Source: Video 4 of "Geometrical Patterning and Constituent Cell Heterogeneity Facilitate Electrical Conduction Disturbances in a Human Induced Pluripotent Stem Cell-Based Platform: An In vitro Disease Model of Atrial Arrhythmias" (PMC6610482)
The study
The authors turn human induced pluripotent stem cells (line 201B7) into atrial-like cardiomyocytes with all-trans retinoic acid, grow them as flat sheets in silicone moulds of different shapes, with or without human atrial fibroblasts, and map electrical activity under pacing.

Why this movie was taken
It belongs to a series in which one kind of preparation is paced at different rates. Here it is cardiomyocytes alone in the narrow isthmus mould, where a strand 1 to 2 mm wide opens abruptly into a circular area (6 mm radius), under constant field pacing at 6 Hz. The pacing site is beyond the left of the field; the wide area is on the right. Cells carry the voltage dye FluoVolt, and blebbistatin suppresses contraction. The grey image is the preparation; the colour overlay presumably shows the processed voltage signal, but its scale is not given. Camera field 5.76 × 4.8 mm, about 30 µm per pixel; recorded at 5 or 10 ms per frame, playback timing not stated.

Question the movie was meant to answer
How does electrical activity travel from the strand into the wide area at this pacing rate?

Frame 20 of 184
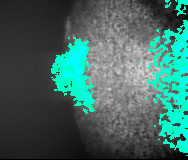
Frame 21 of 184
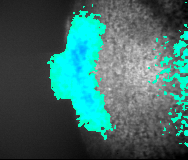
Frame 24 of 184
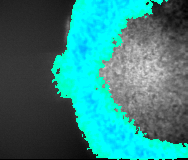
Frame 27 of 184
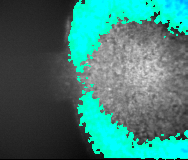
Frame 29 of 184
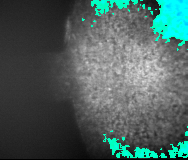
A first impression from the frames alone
The blocked impulse stops in front of cells that repolarised no later than the cells that carried it. Seen: in frame 47 the last depolarised islands sit just inside the mouth, while tissue just beyond them is already below display. Those island cells, which recovered last, fire again by frames 51–52. The front then stops near the downstream margin of the island zone (frames 54–55), and the earlier-recovered tissue ahead stays silent. The first blocked beat stalls at nearly the same line (frames 23–24), with tissue ahead clear of signal since about frame 18. Known: sodium-channel recovery can lag voltage, and a source can fail against a large load. Inference: my notes' explanation, a core still refractory because it repolarised late, is incomplete for the near core. Either post-repolarisation refractoriness differs sharply over a few hundred micrometres, or the widening load at the mouth combines with partial recovery.

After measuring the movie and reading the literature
Last-recovering cells before block: mostly a display effect
In one recording, the cells just behind the place where every second heartbeat signal dies look like the last to recover mainly because their dye signal is larger; with signal size allowed for, the cells ahead recover about 7 to 12 ms later in half of the beats and at about the same time in the other half.

First, what could not be tested: the last 45% or so of repolarisation, upstroke speed and local excitability. The cause of the block therefore stays open.

A sheet of atrial-like heart cells is driven through a narrow strand into a wide area. Every second beat fails in the centre while the edges conduct. The first reader saw that cells just inside the mouth seem to recover last yet fire again, while cells ahead that seem to recover earlier stay silent.

The file is identical to Video_5 in all 184 frames. Its timing fits 6.5 Hz at 10 ms per frame, and it matches Fig. 6F.

On screen, the islands clearly outlast the tissue ahead in three of six conducted beats, by 1.2 to 1.4 frames, and hardly or not at all in the other three. The overlay is a fixed threshold, however, and the island signal is the larger one. Timed to 55% of each site's own peak, tissue ahead recovers later in three of six beats, by 7 to 13 ms, and at nearly the same time in the other three. The reversal is therefore mainly scaling. It is not wholly excluded: at a 50% level one even beat keeps a 0.2-frame reversal, with only 16% of rows later ahead, and single columns just past the line recover 0.4 to 0.5 frame before column 90 on even beats. The resting level is an estimate.

The first reader's doubt about a simple late-recovering core is thus only partly supported. Tissue ahead also activates about 15 ms later, and its mid-level action potential is not longer than that behind. The stop stays within columns 100 to 103 in six of six blocked beats although recovery ahead alternates. But the Fig. 6 legend attributes the distal signal during block to late repolarisation of the previous beat, which favours the ordinary explanation farther in and may extend to the line.

The stop is not a visible wall. In six of six pairs the failing beat shrinks from about 0.76 to 0.58 of the conducted beat between columns 84 and 96, and the stopping column shifts by about 11 pixels with the level chosen. Passive spread and filtering could contribute.

The paper already proposes mild source-sink mismatch with dispersion of refractory period. Searches found no direct match. What is new is small: a scaling correction in one recording. Raw traces at columns 85-125 and local premature stimuli would decide.

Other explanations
1. Ordinary late repolarisation ahead (about 35%). For: ahead later in 3 of 6 beats; published trace at about col 140 still decaying when the blocked beat arrives (by eye); the Fig. 6 legend itself says the distal red area in F-(2) is the late repolarisation of the previous beat; lower 45% hidden near the line. Against: near-equal in 3 of 6 beats, and the wave would also arrive about 1.5 frames later there.
2. Sharp step in post-repolarisation refractoriness at the line (about 10%). For: tissue ahead fails with APD55 no longer than behind. Against: graded decline without a visible step, though filtering may hide one; never measured.
3. Pure geometric load (about 5%). For: Table 1, conduction maintained at 6.5 Hz in 3 of 3 non-isthmus and 0 of 4 isthmus preparations. Against: stall 0.9 mm inside, concave front, 1:1 at 4-5 Hz.
4. Noise, drift or splicing: unlikely; duplicate frames only where no colour is shown, static grey background, six cycles repeat.

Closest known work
Nearest: PMC6610482 (source, opened): same recording and same combined mechanism. Left as new: only a normalised recovery comparison across the line in one recording, showing the displayed reversal is mostly scaling.
PMC5874259 (opened): review contrasting refractory islands with source-sink mismatch; same alternatives, infarcted ventricle.
PMC4217357 (opened): review of source-sink failure at tissue expansions; no recovery comparison.
PMC4829862 (opened): rat monolayers with discordant alternans and wavebreak; related to the opposite-phase alternation here, but with myofibroblasts and low connexin43.
Fast and Kleber 1995, Rohr and Kucera 1997: not opened, known through the source paper; block at or close to the expansion.

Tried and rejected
Display-off time as repolarisation time: amplitude dependent. Baselines 25-70 and recovery levels 50-70%: odd beats always ahead later, even beats near zero with mixed sign. My earlier wording that normalising removes the reversal in every beat for all baselines was too strong and is withdrawn. Diastolic interval beyond the line: no second activation there. Ratios at col 102 and beyond are threshold floors; col 66 sits on a merged cyan colour (ratio 1.0), so both are unused, and no decrement is claimed from the strand. Video_6 recovery timing: signals too small. Video_2 cols 150-162 gave spurious values and Video_7 has 32,378 undecoded pixels, so neither is used for amplitudes there.

